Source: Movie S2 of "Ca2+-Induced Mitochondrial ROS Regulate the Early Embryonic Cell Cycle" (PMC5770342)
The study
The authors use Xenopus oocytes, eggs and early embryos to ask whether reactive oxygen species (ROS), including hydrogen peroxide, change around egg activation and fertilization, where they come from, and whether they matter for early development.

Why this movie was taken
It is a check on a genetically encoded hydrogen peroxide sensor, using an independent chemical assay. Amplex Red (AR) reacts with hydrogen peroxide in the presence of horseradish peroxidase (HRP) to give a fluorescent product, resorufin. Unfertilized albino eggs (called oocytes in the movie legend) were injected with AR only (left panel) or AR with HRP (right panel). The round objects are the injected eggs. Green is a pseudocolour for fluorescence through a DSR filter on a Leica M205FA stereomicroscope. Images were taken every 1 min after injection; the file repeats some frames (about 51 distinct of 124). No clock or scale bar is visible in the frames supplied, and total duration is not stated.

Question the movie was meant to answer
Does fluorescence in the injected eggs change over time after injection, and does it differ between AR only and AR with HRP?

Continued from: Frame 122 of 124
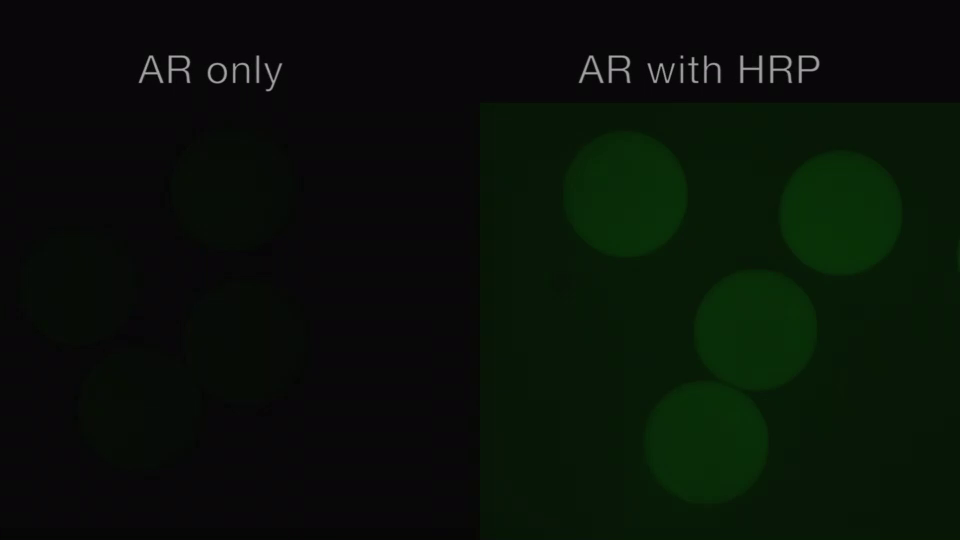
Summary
Each unfertilized egg balances hydrogen peroxide production, probably by mitochondria or NADPH oxidases, against removal by catalase and peroxiredoxins. Injected HRP uses peroxide to oxidize Amplex Red to resorufin, which accumulates, so its rate of rise tells more about peroxide than its brightness does. Times here count new images, about one every four frames, at one image per minute; the whole movie then spans about 28 minutes.

During the opening fade-in, HRP eggs already exceeded AR-only eggs. By about 2 minutes after the first image (frame 10) they had brightened beyond the fade, while product streamed through the medium. The two eggs along the stream gained most at first, at their rims; their dim centres filled in by about 7 minutes (frame 31). All HRP eggs rose a further 12–32% by about 11 minutes (frame 48), slowed to 3–5% by 15 minutes (frame 65), then rose again, by 5–9% to frame 82 and 11–14% to about 23 minutes (frame 99). Between frames 65 and 82 AR-only eggs brightened too, so part of that gain is uncertain. Little more was gained before the fade-out began at frame 109. AR-only eggs gained about 12% from frame 31 to 108, against about 50–65% in HRP eggs, and their medium stayed dark. Eggs in both groups widened slightly early on and then kept smooth outlines, with no resolved activation contraction.

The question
Yes to both parts: fluorescence rises in eggs given Amplex Red with HRP and changes far less in AR-only eggs. Frames 31, 48, 82 and 99 show the rise and the difference under steady display; frames 2–16 and 109–124 are faded and cannot be used alone for rates.

The movie answers this descriptive question clearly. It only partly validates peroxide detection: HRP dependence fits peroxide in the eggs, and each egg gains relative to the medium beside it, but there is no catalase control, oxidation of the mixture before or outside injection is not excluded, and glowing medium adds to the eggs' signal. Light-driven oxidation is also untested; in other work illuminated resorufin makes more resorufin from Amplex Red and generates peroxide [PMC7954804]. The movie does not show how much peroxide the eggs make, where, or whether activation changes it.

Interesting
1. Medium around HRP eggs brightens substantially while medium around AR-only eggs stays dark. Resorufin may leave the eggs, or leaked HRP and Amplex Red may react outside. The glow is clear, its source uncertain. Assay the medium for HRP, add catalase outside the eggs, and inject resorufin alone to measure escape.

2. Eggs in both groups widen by about 5% between frames 10 and 31, then nearly stop. Settling or flattening would do this easily; if the eggs instead grew equally in all directions, their volume would have risen by roughly 15% in about five minutes. Overactivated Xenopus eggs also enlarge [PMC11121189], but nothing here identifies that. I am fairly sure of the widening but not its cause. Side-view imaging of uninjected and mock-injected eggs, in media of different osmolarity, would separate these.

3. The middle and lowest HRP eggs begin with brighter edges and dim centres, then even out by frame 31. The bright edges face the stream, which favours uptake or adsorption of external dye; slow diffusion through yolk could then even it out, and brief cortical peroxide production is speculative. Compare optical sections of eggs injected with resorufin, bathed in it, or injected with AR and HRP with or without catalase.

